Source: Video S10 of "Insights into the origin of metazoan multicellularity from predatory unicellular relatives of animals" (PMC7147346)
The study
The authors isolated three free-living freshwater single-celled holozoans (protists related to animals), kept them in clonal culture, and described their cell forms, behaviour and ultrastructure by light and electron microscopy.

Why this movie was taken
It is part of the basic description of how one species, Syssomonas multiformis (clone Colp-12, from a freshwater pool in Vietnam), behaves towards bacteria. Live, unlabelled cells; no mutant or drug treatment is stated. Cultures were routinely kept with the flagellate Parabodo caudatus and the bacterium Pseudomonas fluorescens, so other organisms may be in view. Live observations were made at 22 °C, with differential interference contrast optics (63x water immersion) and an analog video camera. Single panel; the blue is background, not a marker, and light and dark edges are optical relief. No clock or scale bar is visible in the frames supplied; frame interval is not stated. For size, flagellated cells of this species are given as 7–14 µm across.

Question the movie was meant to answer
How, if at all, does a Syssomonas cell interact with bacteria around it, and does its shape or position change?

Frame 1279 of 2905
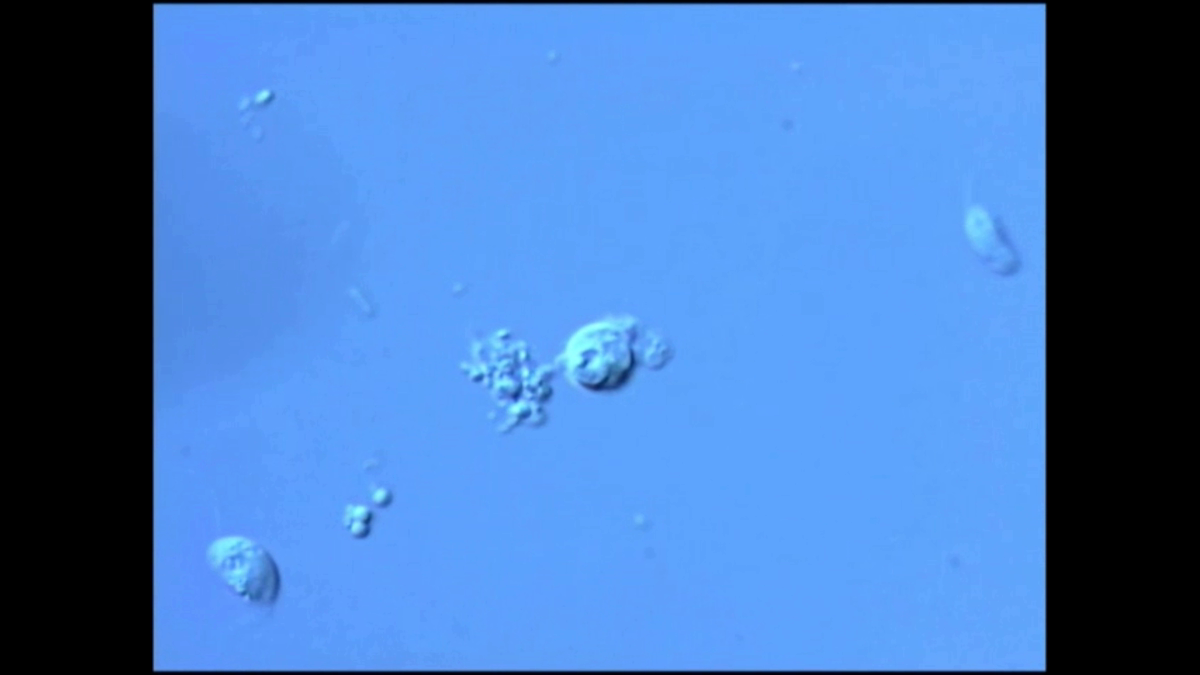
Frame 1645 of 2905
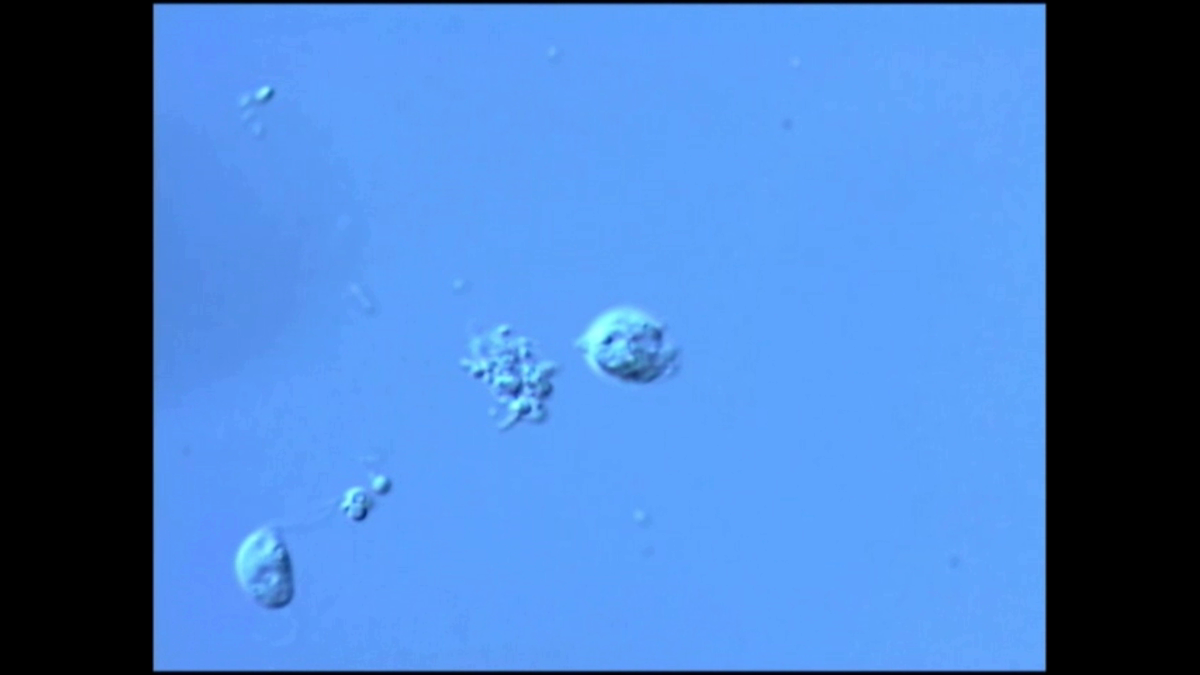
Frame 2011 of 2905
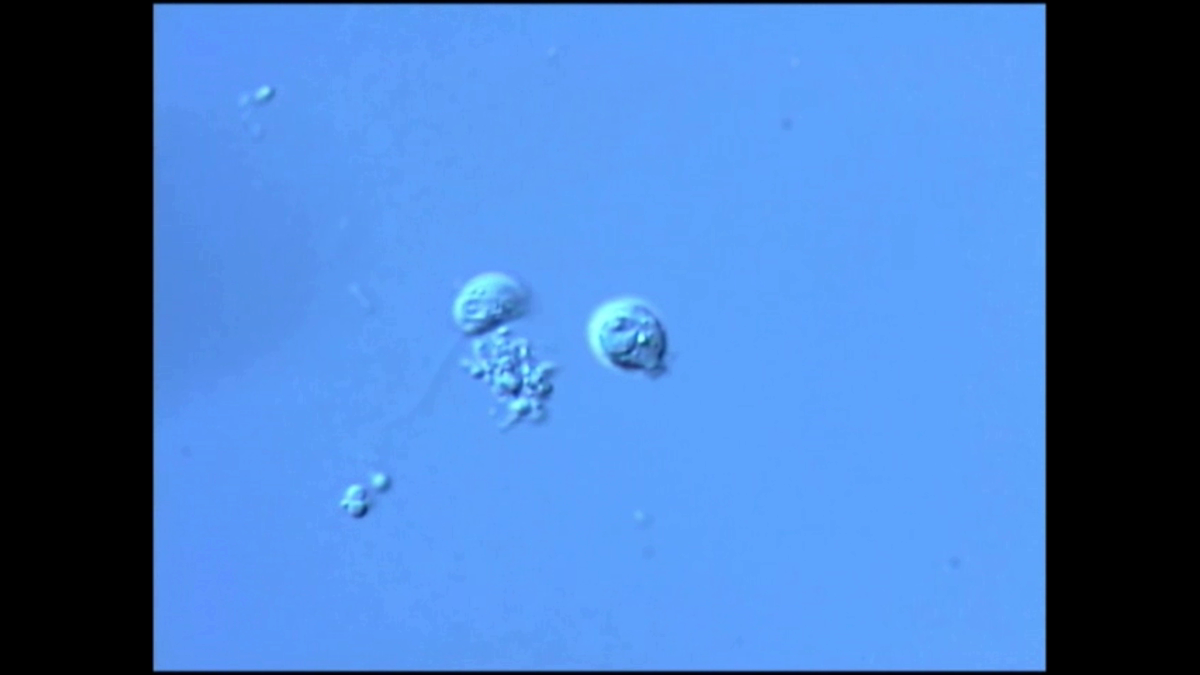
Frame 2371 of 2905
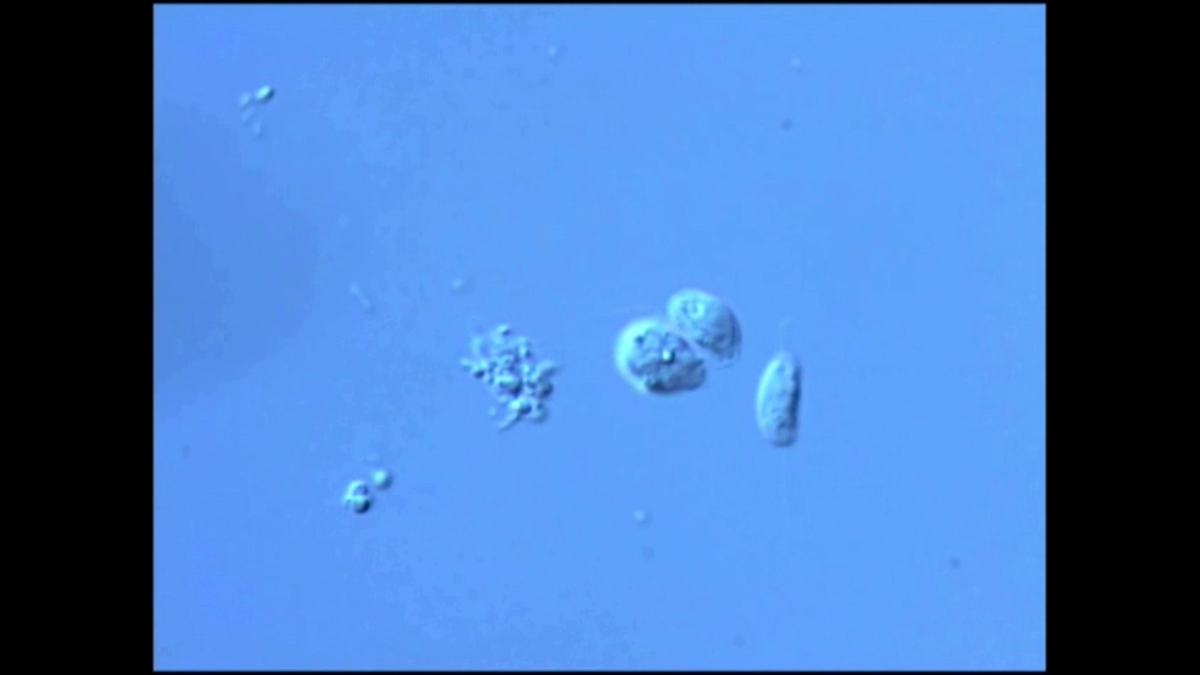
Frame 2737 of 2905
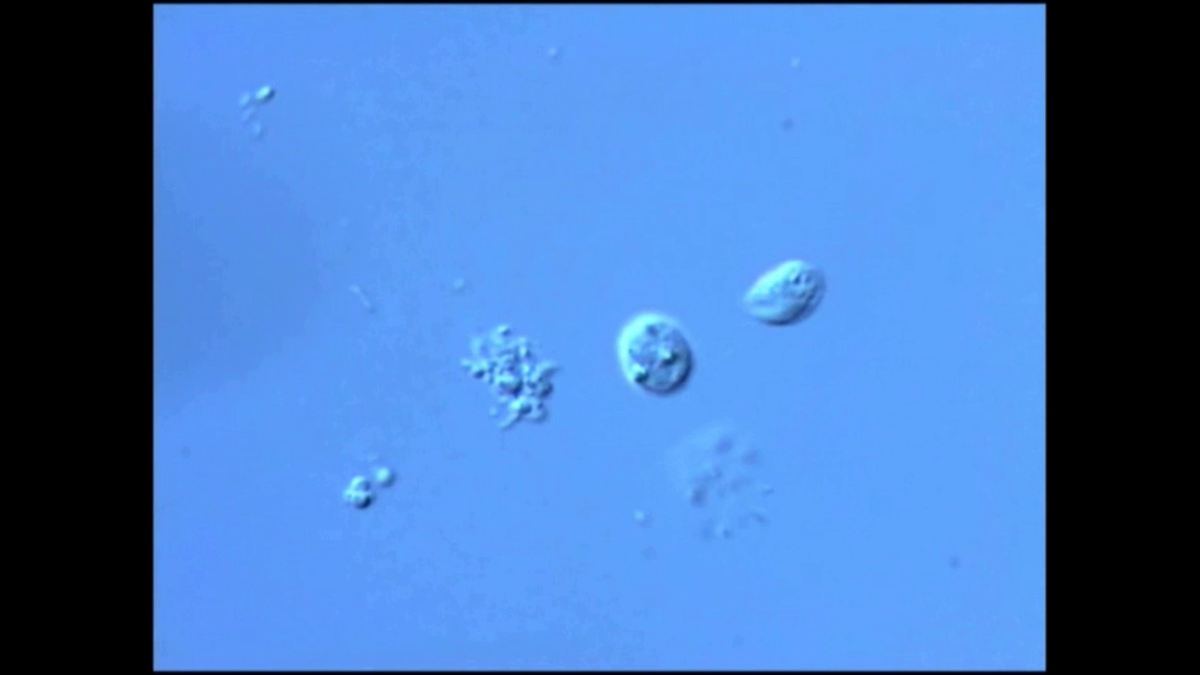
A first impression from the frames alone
Prolonged, multi-step handling of a bacterial clump by a broad, ruffled lobe, ending with the clump gone. Seen: the round cell grows a ruffled lobe (1079-1328), bacteria are pressed into its edge (1411-1660), a ragged truncated lobe persists (1826-1992), a small tuft remains (2011-2241), and the cell is smooth with no separate clump by 2737. No bacterial group is left behind as it moves away (2822). Inference: phagocytosis of clustered bacteria by a cell known mainly as a predator of eukaryotes. It is extended and repeated rather than one quick gulp. Closure of a cup is never resolved, so sticking to the surface or loss with the visiting flagellate remains possible.

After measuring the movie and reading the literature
Single-celled animal relative appears to swallow bacterial clump
In one filmed event, a Syssomonas cell spread a broad thin lobe over a small cluster of bacteria, the cluster vanished as a separate object, and its former spot was empty when the cell left; the paper itself presents this movie as feeding on bacteria.

The tests that would settle this, a z-stack, labelled bacteria or electron microscopy of the vacuole, cannot be run on this film. Whether the bacteria end up inside a membrane is therefore untested. What follows is one event in one cell (1 of 1 in this movie; 0 of 4 other movies opened show a complete uptake).

Syssomonas multiformis is known mainly for sucking out other flagellates, but its discoverers also state that it eats clusters of bacteria with short pseudopodia, citing this very movie. The first reader largely rediscovered the film's declared subject.

The core is in the pixels. A labelled clump about 5-6 um across lies beside a round cell. A passing flagellate had swept it there at about frames 541-586, which the first reader missed. From 1041 the cell raises a thin veil, which widens into a lobe at 1246-1411. The clump is outside the cell until about 1496, overlapped by 1576, and has no separate outline by about 1741-1841.

When the cell moves off, the clump's former place at 2841-2851 has texture 1.0-1.3, like background, while the big clump nearby remains sharp at 22-23. The earlier value there, 11.8-14.7, includes some cell edge. Focus or drift does not explain the loss. The second flagellate reaches this cell only at about 2116-2156, after the clump has gone.

Two corrections. The ragged lobe and 'tuft' look like clear cytoplasm, a fan that becomes a smooth lobe, though bacteria within it are not excluded. 'Repeated' handling is one slow covering plus continued lobe movement.

Several results do not help. Outline area showed no growth and has no valid before value. A second area measure rose and fell with the moving cell. Inclusions that might be a new vacuole depend on focus. In S3 a lobed cell touched a bacterial chain and left it apparently intact, so contact and a lobe do not by themselves mean feeding.

Phagocytosis is the best explanation, at about 82%. The main rival, about 12%, is bacteria carried off on the underside; no attached granules were visible on the departing cell.

The nearest other paper opened describes Salpingoeca rosetta engulfing single bacteria at its collar; Ministeria also phagocytoses bacteria. Fig. 2 and Fig. S1 were viewed and show no bacterial uptake. Fig. 5 was not opened for lack of calls; its legend lists no bacteria in vacuoles. The finding is real as an appearance, and already in the source paper; only the order of steps in one cell is left.

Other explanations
1. Clump stuck to the underside or surface and carried off (about 12%). For: closure never seen; in S3 a small cluster seems to sit at a cell's trailing end at frame 445. Against: no granular attachment visible on the outline at 2491-2851, with the cell in several orientations. Bacteria hidden under the cell are not excluded.
2. Removal by a flagellate (about 3%). For: a flagellate did displace this clump at 541-586. Against: the clump was gone as a separate object before the second visitor's contact, and none was seen carried away.
3. Dispersal or detachment into another focal plane (about 3%). Against: site empty through available focus changes and no drifting pieces in sampled frames. Only every fifth frame was available.
4. Focus or drift artefact (<1%). Against: big clump sharp while the site is blank.
Separate caution: the lobe may be ordinary amoeboflagellate crawling; a similar lobe in S3 met bacteria without uptake, so lobe formation alone does not show feeding.

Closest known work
PMC7147346 (opened; source): same movie and same claim of feeding on bacterial clusters with pseudopodia. Left over: only the frame-by-frame order in one cell.
PMC4012994 (opened; nearest other paper): Salpingoeca rosetta, live phagocytosis; a refractile mass extends over about 20 s on average (n = 8) to engulf a captured bacterium. Same: engulfment by a cell extension in a holozoan. Different: collar-based, single bacteria.
PMC13366479 (opened): Ministeria vibrans, phagocytosis of bacteria in culture. Same: holozoan bacterivory. Different: no lobe-over-cluster account in the passages read.
PMC3180281 (not opened, search abstract only): cercozoan flagellates eating bacteria and eukaryotes; unrelated lineage.

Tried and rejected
- Cell area as proof of ingestion: outlines merged with neighbours before 1341 and at 2141-2441 and followed focus; no growth shown.
- Area beyond a fixed line as a clump time course: non-monotonic, includes the cell.
- Refractile inclusions as a new food vacuole: focus dependent.
- Late tuft as residual bacteria: looks like a hyaline lamella, not proven.
- First crops of S3 and S4 missed the cell and were redone.
- Full-movie load ran out of memory; first segmentation gave no output.
- Folder other8 existed at the start and was not used.
- Fig. 5 could not be opened: call limit reached.

